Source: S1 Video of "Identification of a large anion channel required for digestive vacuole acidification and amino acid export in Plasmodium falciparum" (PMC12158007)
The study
Malaria parasites digest host hemoglobin in an acidic organelle, the digestive vacuole (DV, about 1 µm across), where released heme is stored as hemozoin crystals. The authors harvest DVs from trophozoite-stage parasites grown in human red blood cells and use patch-clamp on single DVs to study transport at their membrane.

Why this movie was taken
It documents the organelle-attached patch-clamp arrangement, with one isolated DV held at the tip of a narrow glass patch pipette. The authors use hemozoin movement inside the DV as an indirect sign of its condition. Single panel with black borders; no fluorescent marker is described for this movie. Filmed at room temperature on an inverted microscope with a 100x oil objective, by a smartphone mounted on the eyepiece; the recording was magnified and trimmed. The parasite line is not stated for this movie, and no drug treatment is mentioned. Frame interval, playback speed and scale are not given; no clock or scale bar is visible in the frames provided.

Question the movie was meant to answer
What, if anything, does the hemozoin inside the DV do while the organelle is held on the patch pipette?

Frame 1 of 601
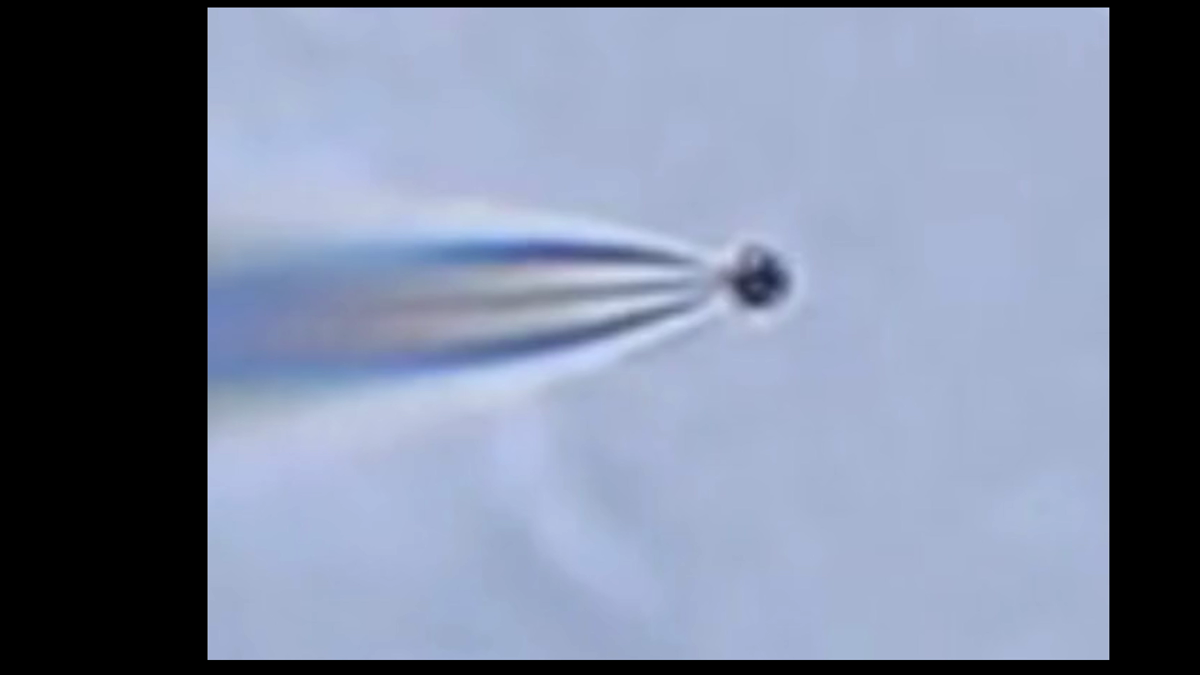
A single digestive vacuole, taken out of a *Plasmodium falciparum* trophozoite, sits at the mouth of a glass patch pipette. In the living parasite this organelle is where hemoglobin taken up from the red cell is broken down by proteases. Other work shows that V-type proton pumps keep its lumen at about pH 5 to 5.5, and that transporters such as PfCRT move solutes out across its membrane. The heme that is released is toxic, so the parasite crystallizes it into hemozoin, which absorbs and refracts light strongly enough to be seen without a label. In the organelle-attached arrangement, the membrane patch under the pipette mouth is the part whose ion currents can be recorded, while the rest of the vacuole stays closed around its contents.

Here the vacuole is compact and round, and it is packed with dense hemozoin broken by small paler gaps, probably lumen between crystals or bright crystal facets. The pigment is confined to one body with no crystals scattered around it, which fits an unruptured membrane but does not prove a tight seal or a maintained pH. A narrow link joins it to the glass, possibly membrane drawn toward the opening. One frame cannot show motion; if the crystals are free in fluid, the pattern of gaps should rearrange while the outline holds.

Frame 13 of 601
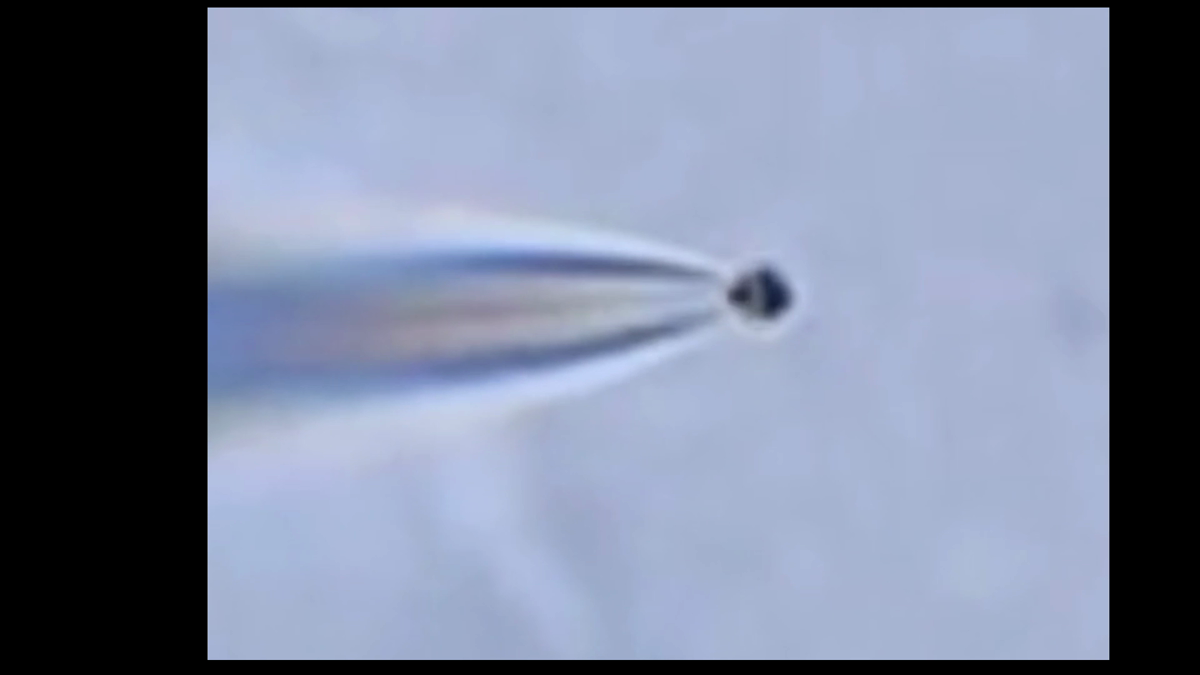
The hemozoin rearranges inside the vacuole while the organelle stays attached to the pipette. At first the crystals form one dense mass with scattered pale gaps. Pigment then appears on the pipette-facing side, and by the end a pale band separates a small clump near the glass from a larger one on the far side. No crystals escape, so the membrane still appears to enclose them.

In living trophozoites, hemozoin is known to tumble in the vacuole. Here the crystals are probably moving in a lumen that is still fluid. Thermal jostling could do this without any ongoing digestion, but these frames do not show what drives the motion. The pipette's inner lines also fade over the same interval, so a focus shift may account for part of the new pattern, and rotation of the whole vacuole is possible. Continued reshuffling at steady focus would favor free crystals.

The earlier "narrow link" now looks more like the vacuole's tapered, pigment-containing end than a drawn-out membrane thread.

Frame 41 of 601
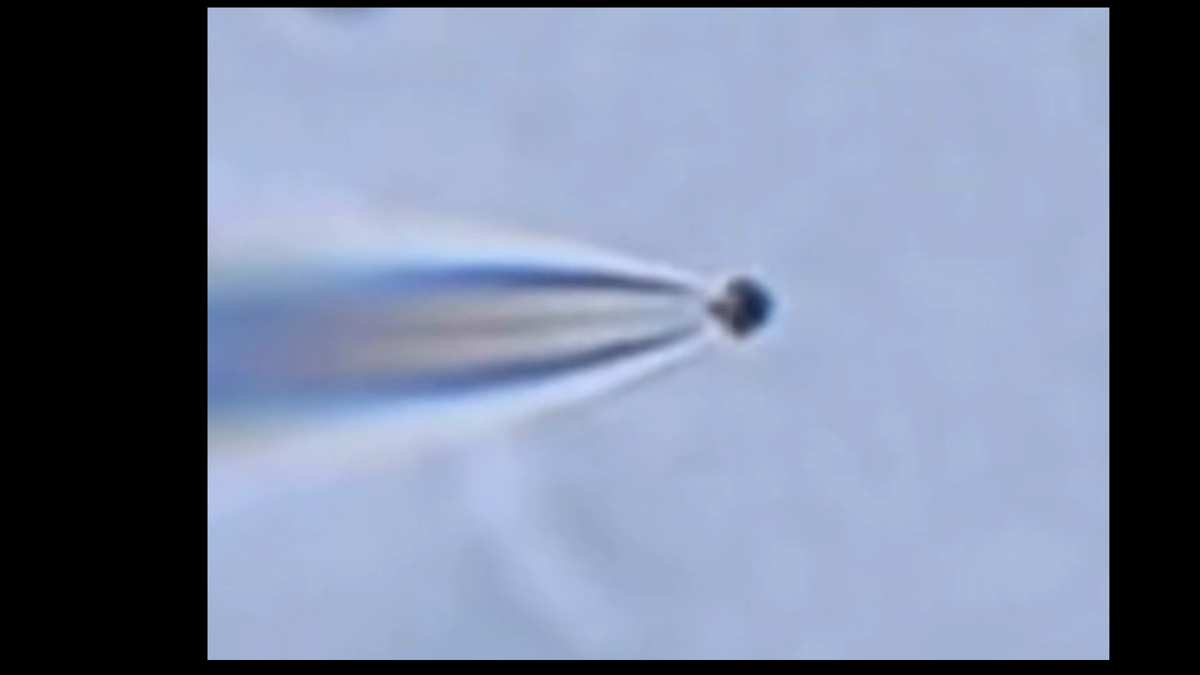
The hemozoin keeps reshuffling inside the attached vacuole, with no net direction. The two clumps split by a pale band give way to a curved mass open on one side. The pigment then becomes patchy, dense, ring-like around a pale center, and finally dense again with a small clump near the glass. In the later part the pipette walls stay about equally sharp while the pattern still changes, so focus alone is a weaker explanation than before. Rolling of the vacuole about the pipette axis remains possible, though a rigid crystal mass would less easily produce such varied patterns.

This restless, reversing motion fits separate, submicron crystals suspended in fluid. Thermal collisions could produce it, but so could any drive acting on each crystal in changing directions. Such mobility is not guaranteed outside the parasite: in another movie of this study, described as showing loss of tumbling after about 1 h, the pigment of an isolated vacuole is nearly still. Here the lumen has therefore probably not gelled or collapsed, but its pH and pump activity are not reported. The vacuole shifts together with the pipette, stays about the same size and releases no visible crystals, so attachment and containment both hold.

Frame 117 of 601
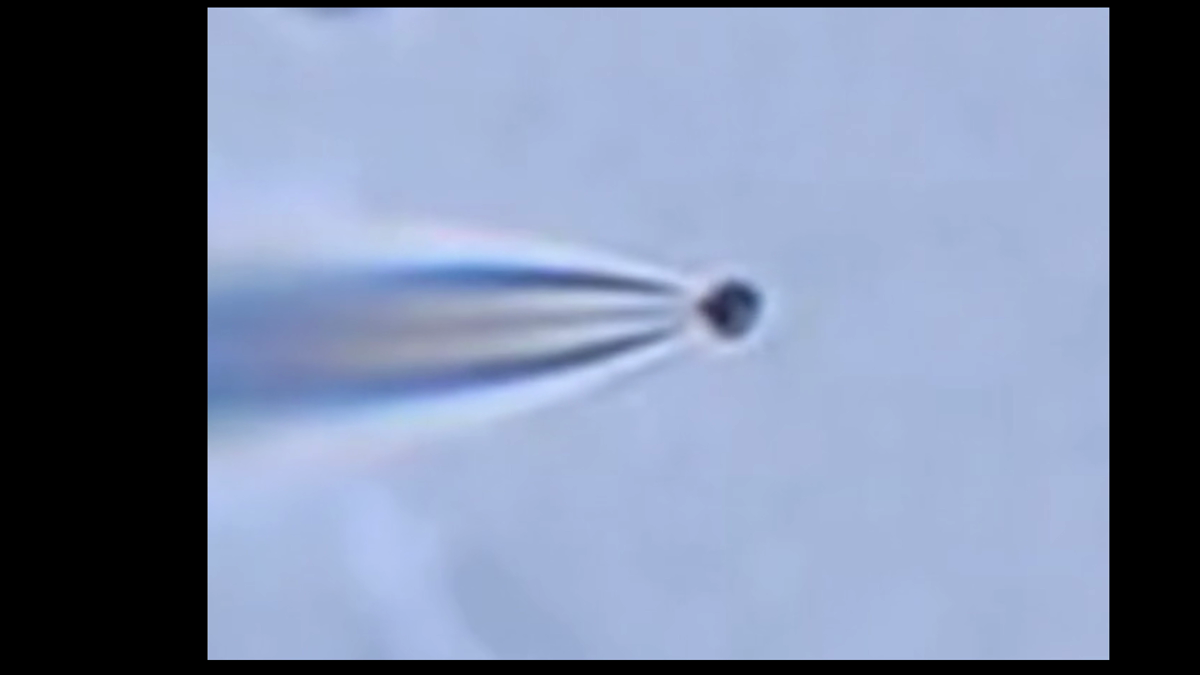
The crystals stay mobile, and the hemozoin keeps moving between the far side of the vacuole and its tapered end at the glass. Starting from a dense body, a pale gap opens beside the glass with pigment heaped on the far side. The pigment then splits into lobes, the end near the glass turns pale, and a dark mass gathers there. It next breaks into patches before looking dense again. The pipette walls stay fairly sharp through most of this, which favors crystals moving within the lumen, although some rolling of the vacuole is still possible.

Pigment coming and going in the taper supports reading it as part of the lumen. The return to a dense look is probably crystals overlapping in projection, since the vacuole neither shrinks nor swells clearly.

Recent work has proposed that peroxide breakdown at the crystal surface propels hemozoin, as an alternative to thermal motion. These frames cannot separate the two.

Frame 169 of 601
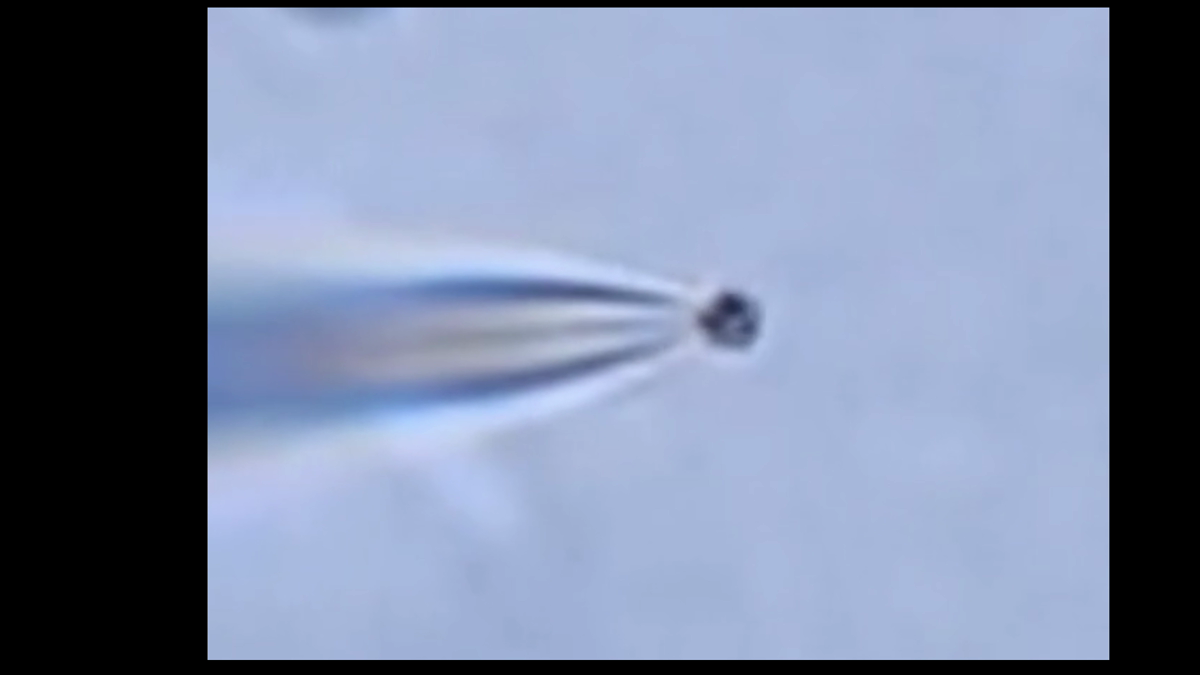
The hemozoin is still mobile, and it opens repeatedly around a pale center while the vacuole goes on holding it without visible loss. From a dense, tapered mass, the pigment opens briefly around a small bright center, then spreads into lobes with a pale notch along one side. After a blurred, denser phase it forms a near-ring around a small pale center. A pale wedge then opens toward the far side, and finally the crystals make a compact, patchy cluster. The pipette's inner line fades and returns, so focus varies. Yet the dense, ring-like and patchy states all occur when that line is visible, which makes real rearrangement more likely, though rolling of the vacuole could still contribute.

Hemozoin crystals from trophozoites have a median length of about 0.3 µm [PMC11192761], so in a vacuole about 1 µm across they are probably crowded. Small shifts or turns would then open and close the fluid gaps between them, without any crystal traveling far. The lack of progressive clumping or settling suggests that they have not locked together, but does not show whether heat or surface chemistry drives them.

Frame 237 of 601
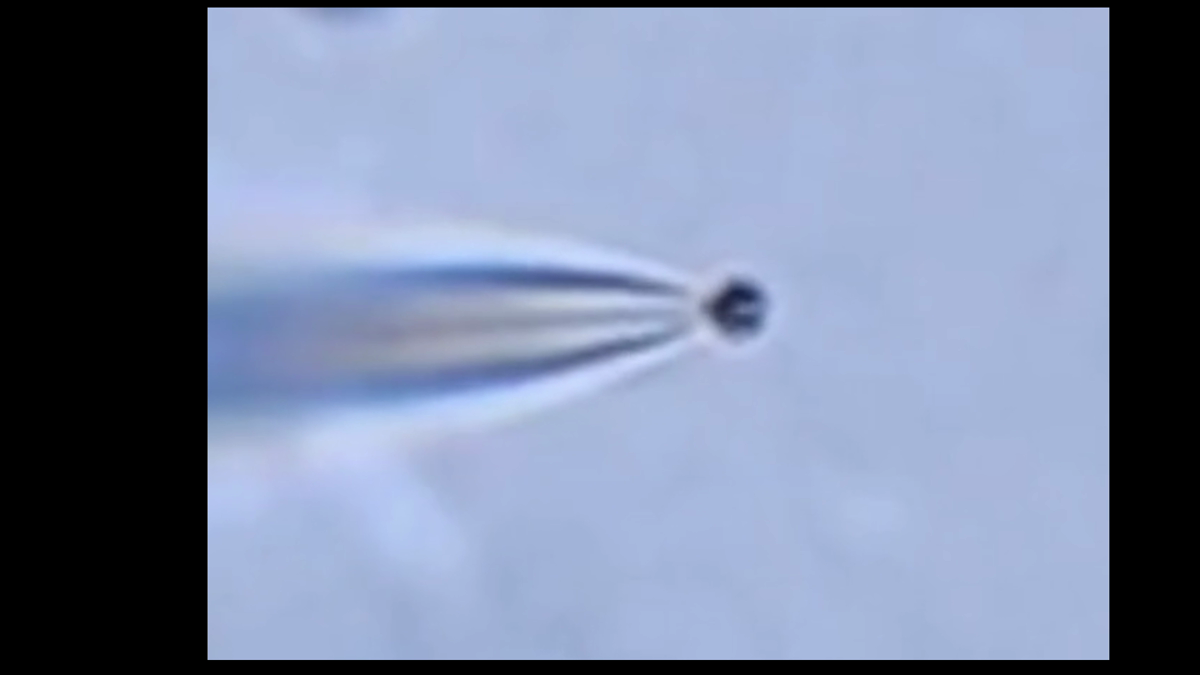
The hemozoin crystals still rearrange freely, and here they twice clear the middle of the vacuole before filling it again. The patchy cluster first becomes dense and tapered toward the glass. A small pale spot then appears on the pipette side and widens into a broad pale center with pigment around it. This fills for a moment, reopens as a ring, and closes from the glass outward. By the end, dark pigment occupies the pipette-facing half and only a pale slit remains on the far side. The pipette's inner line is faint while the center is widest, so focus may exaggerate that opening. The brief filling, the second ring and the final closing all occur with the line clear, so they are probably real movement, though rolling could still contribute.

The ring probably forms when crystals happen to lie around the periphery, leaving fluid between them; a bright crystal facet could add to the pale center. Because the ring does not last, the crystals do not seem fixed to the membrane as a stable shell. The vacuole keeps its size and stays attached, with no visible pigment leaking out.

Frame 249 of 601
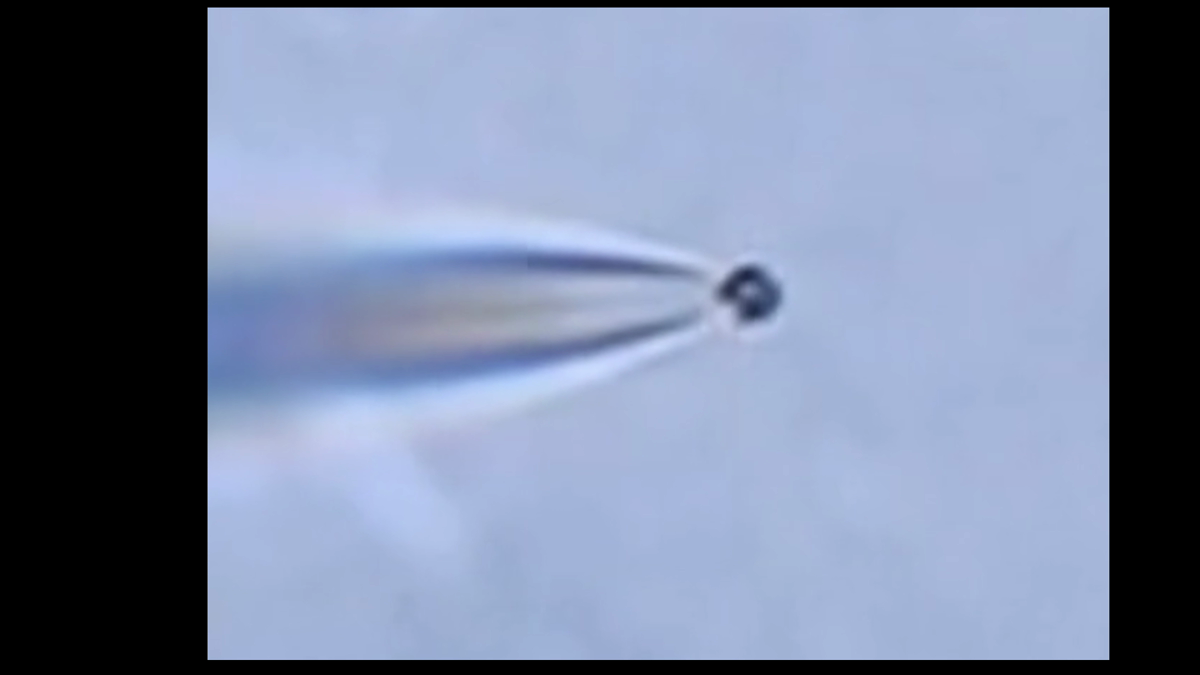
The hemozoin keeps turning over, and the gap in the pigment moves from the far side of the vacuole to the side nearest the glass. The pale slit first widens, so that the pigment forms a C open away from the pipette. It then closes around a small pale center, fills in to an almost uniformly dense body, and reopens as a lobed ring with a bright center and a notch beside the glass.

Rolling about the pipette axis would not carry a gap from the far end to the near end, so this points to crystals moving relative to the membrane. The pipette's inner line fades while the C closes, so focus may add to that step. The line is equally faint in the dense body and in the ring that replaces it, so focus explains the reopening poorly.

The ring's quick return slightly weakens my view that it is only a chance arrangement: some crystals may be loosely associated and tumbling together, looking dense when they overlap in projection. The vacuole remains attached, similar in size, and without visible pigment loss.

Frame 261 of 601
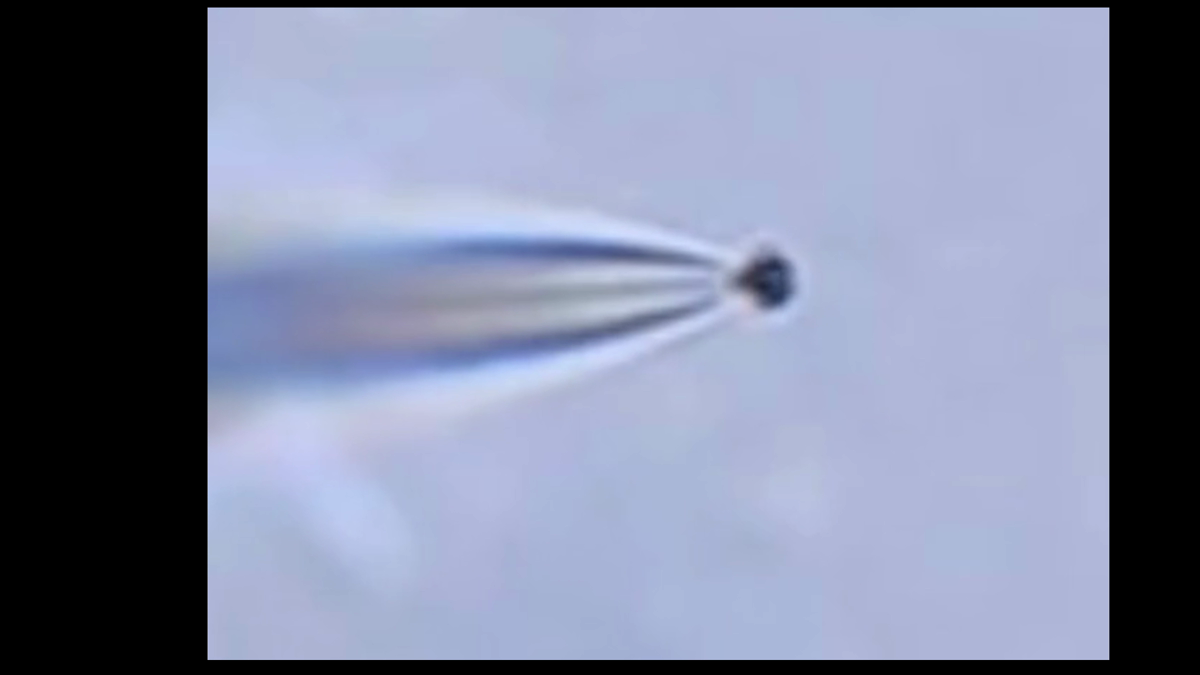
The hemozoin closes up again: the open ring breaks apart and the crystals fill the vacuole's middle, with a dark point reaching into the taper at the glass. The bright center first joins the notch beside the pipette, turning the ring into a C. It then breaks into small pale spots, and the pigment becomes a dense, tapered body with only brief pale flecks.

The ring opens and fragments while the pipette's inner line is still faint, so those steps are probably real crystal movement. The line sharpens as the dense body appears, so focus may add to the later, more uniform look. Because the ring comes apart piecemeal, any association between crystals is probably loose, although a tumbling cluster seen from new angles could look similar.

The dense phase shows less internal change, but overlapping crystals hide each other's motion, so this is not evidence of arrest. The vacuole moves with the pipette, with no visible pigment loss or clear size change.

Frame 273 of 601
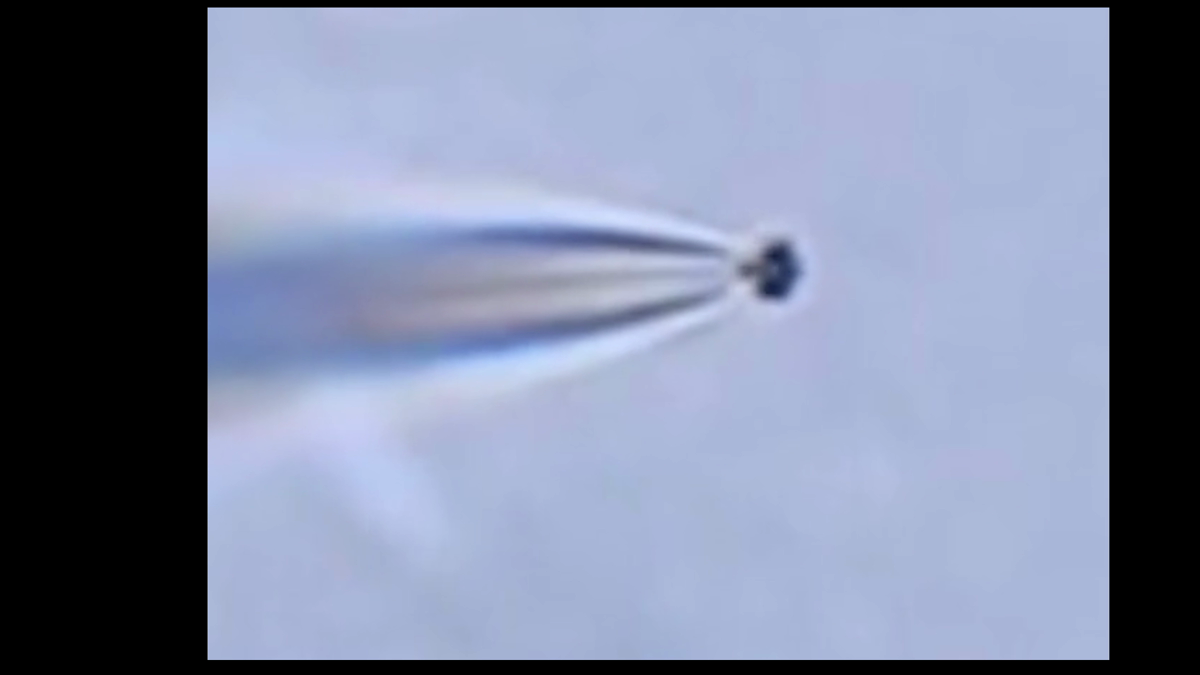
The crystals loosen again after their dense phase, which supports the earlier caution that a dense look did not mean arrest. The hemozoin stays compact at first, with only a brief notch on one flank. A pale spot then opens near the middle, leaving a curved mass on the far side, and it shrinks and fills within a few frames. By the end most pigment is a dense block away from the glass, joined to the pipette end by a thin dark strand with pale space on either side.

The pipette walls and inner line remain visible throughout, so a focus change explains this poorly, although rolling could still contribute. The strand is probably one crystal, or a few end to end, lying in the tapered lumen while neighbors have moved out of it. The taper therefore seems to be space that crystals enter and leave rather than a plug of trapped pigment. No pigment visibly escapes, and the vacuole remains attached.

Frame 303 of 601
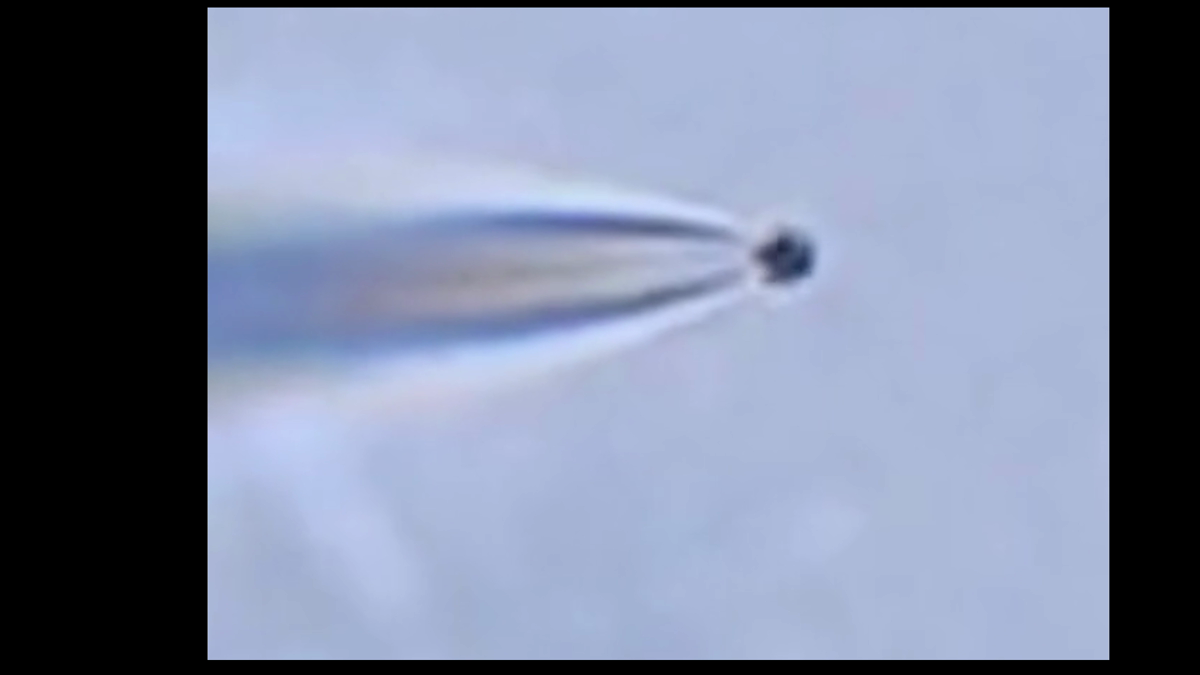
The crystals in the vacuole's body keep shifting, while pigment lingers in the taper before drawing back from it. The dark strand stays next to the glass as a notch opens on the far side, shrinks to a pale spot, and reopens as an oblique slit that splits the main mass. The crystals then close into a dense body that changes little for several frames, and pigment slowly broadens at the base of the strand, making the vacuole look tapered again. A pale gap appears along one flank, and by the end the crystals form a patchy cluster with little pigment in the taper.

The lingering strand suggests that a crystal in this narrow end is briefly hindered by the membrane or its neighbors, but its later retreat argues against permanent trapping. The slow stretch may also be hindrance, although overlapping crystals could hide movement. The pipette's inner line is faint through both the slit and its closing, so that step is probably real. It is clear during the tapered state and fades at the end, so focus may exaggerate the final patches. Rolling could also contribute. The vacuole remains attached, with no visible pigment loss or clear swelling.

